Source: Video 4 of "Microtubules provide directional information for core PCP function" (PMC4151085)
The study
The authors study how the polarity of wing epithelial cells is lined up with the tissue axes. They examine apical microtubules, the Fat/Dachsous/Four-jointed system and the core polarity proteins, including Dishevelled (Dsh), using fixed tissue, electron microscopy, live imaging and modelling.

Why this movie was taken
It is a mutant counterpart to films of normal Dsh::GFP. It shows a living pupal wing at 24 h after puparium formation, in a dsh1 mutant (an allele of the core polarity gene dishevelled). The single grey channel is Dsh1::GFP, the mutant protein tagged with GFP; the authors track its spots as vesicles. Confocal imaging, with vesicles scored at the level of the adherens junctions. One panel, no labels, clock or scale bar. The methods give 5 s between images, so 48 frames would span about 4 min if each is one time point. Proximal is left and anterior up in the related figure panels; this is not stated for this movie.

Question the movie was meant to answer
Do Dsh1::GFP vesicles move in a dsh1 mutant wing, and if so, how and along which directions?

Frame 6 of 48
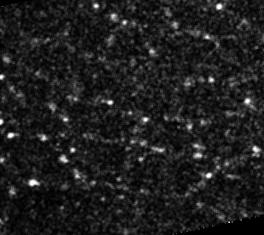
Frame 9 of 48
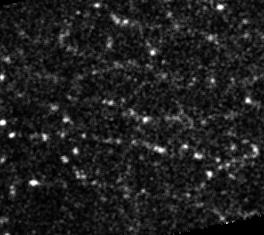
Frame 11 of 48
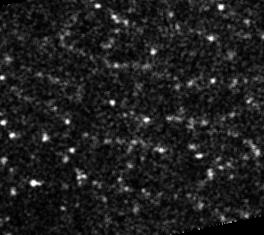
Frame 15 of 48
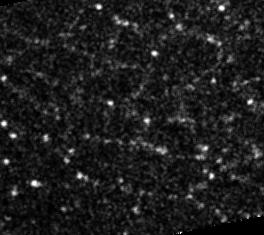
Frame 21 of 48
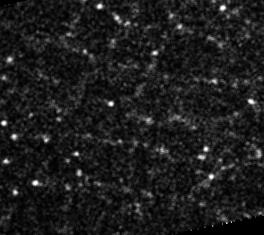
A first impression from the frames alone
Two successive Dsh1::GFP runs use the same lane and end at the same stop. Frames: a punctum advances toward the putative distal side from frame 8 to 15. A punctum then advances along almost the same path from frame 16 to about 20 and holds until 22. Both end just above the same fixed punctum, and the second has vanished by frame 23. Established: core-protein vesicles are reported to travel on apical microtubules aligned near the proximodistal axis. Inference: one microtubule or bundle persists for over a minute and ends, or crosses a trap, at that stop. A repeated stop inside the cell interior, without functional core polarity, would mean local track geometry or a tether limits run length. Alternatively, a few fixed sites along the line light up in sequence.

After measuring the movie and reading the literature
Spots reuse a path and end point
In one living dsh1 mutant fly wing, spots of tagged Dishevelled crept along the same short path and twice reached the same place; whether this was one spot going back and forth or two in turn, and whether the end is a cell edge, could not be settled.

Vesicles carrying the polarity protein Dishevelled travel across wing cells, probably on microtubules. The first reader saw two mutant Dsh1::GFP spots use one path and stop at one place, and proposed a track end or trap inside the cell. No microtubule or membrane is labelled here, so neither that cause nor any other can be tested directly.

The observation holds. After drift correction, a spot moves from x = 178 to 201 in frames 8-15, and a spot then moves from 185 to 201 in frames 16-22. Both follow one line to about 0.7 px at 2.8 and 2.9 px per frame, and their last positions differ by 0.8 px. Positions interleave and vacated positions go dark, so these are moving objects, not lamps lit in turn. But the first run is at the end point for one frame only, and the lane carries about six episodes, of which only these two reach x = 201.

Is the end inside the cell? A faint oblique line in the time average passes through the stop and could be a dim cell edge. That test chose the line after looking. When random points were also allowed their best line, 5% did as well on the median image and 15% in the later frames. The edge is therefore possible, not shown, and an interior stop remains open.

One vesicle or two? In frames 1-24 there is one bright spot at a time, and three of five transitions have no gap or overlap. Random timing would seldom do this, but the episodes were defined after seeing them. A second lane in the same movie helps: there a lone spot steps 14-15 px in one frame, twice reaches the same far point (x = 82, 83) and comes back. So one spot can make such jumps. The order is opposite, however, with the fast step directed distally. Movie-wide pairing shows no proximal bias, wild-type Video 2 shows shared paths without such jumps, and no frame catches a return in the reported lane. I leave one vesicle and two in turn as equally likely.

The source paper reports shared paths, repeated sites and backtracking in wild type, and P-D movement with failed fusion in dsh1; its dsh1 plot gives only net direction. What is added is a mutant example in one lane, plus one related lane. Faster imaging with membrane and microtubule labels would decide.

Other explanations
(a) One vesicle that creeps out and is returned within one or two frames. For: no gap or overlap at 3 of 5 transitions (7-8, 15-16, 22-23); random placement of the first three episodes in 22 frames gives no overlap in 0.15% of trials, all six in 0.003%. Runs 1 and 2 are similarly bright. In lane A a lone spot steps 67 to 82 (frames 27-28), comes back through 75 by frame 30, and later steps 62, 76, 83, 78, 70 (frames 43-47), so a single spot can cover 14-15 px in 5 s. Against: episodes were defined after seeing them and merging hides overlaps; 2 of 5 transitions have gaps; no frame catches a return in the reported lane; brightness halves after frame 22; lane A has the opposite order (fast distal, then back); movie-wide pairing has no proximal bias (11 proximal, 19 distal). About 0.45.
(b) Two vesicles in turn, one leaving the plane as the next appears. For: the paper reports shared paths and disappearing Dsh1 vesicles. Against: three exact hand-offs. About 0.45.
(c) Fixed sites lighting in sequence. Against: positions of the runs interleave, run 2 steps are 3.2-4.4 px, and vacated positions drop to 36-70 grey levels. About 0.05.
(d) A tether or track end inside the cell, as the first reader proposed: not excluded, about 0.4; the weak lasting focus at x = 200 would fit it as well as a cell edge.
(e) Drift or splice: excluded.

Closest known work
Nearest, opened: PMC4151085, the source. Same: shared paths, repeated sites and backtracking in wild type; P-D movement and failed fusion in dsh1. What is left as new: a dsh1 lane reused with the same end point, and single-spot excursions of 14-15 px per frame in lane A.
PMC4810745 (passages opened): Dsh::GFP vesicle directions and frequency; no repeated runs in the passages read.
PMC10662051 (passages opened): vesicles with kinesin-3 and dynein reverse direction in vitro; same class as back-and-forth motion, purified system.
PMC12021295 (keyword passages opened): nothing on reused tracks found.
PMC6605799 (abstract only): exocytosis hotspots in cultured cells.
Shimada 2006 and Olofsson 2014 were not found by search and are known only as cited.

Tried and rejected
Boundary at the stop: strong against random lines but 5.2% and 15.2% with best-line selection, so lowered. Movie-wide vanish/appear pairing: 30 at lag 0 but 28 at lag -2, no proximal bias. Video 2 steps: no counterpart of the jumps. Column profiles were ambiguous. Other lanes B-F: B moves left then holds, C goes out and back gradually, D-F too sparse or mixed; none shows the slow-out, sudden-back pattern. Speeds are left in pixels: the movie has no scale bar, and a figure-based estimate for Video 2 cannot safely be carried over. A check was an empty script.

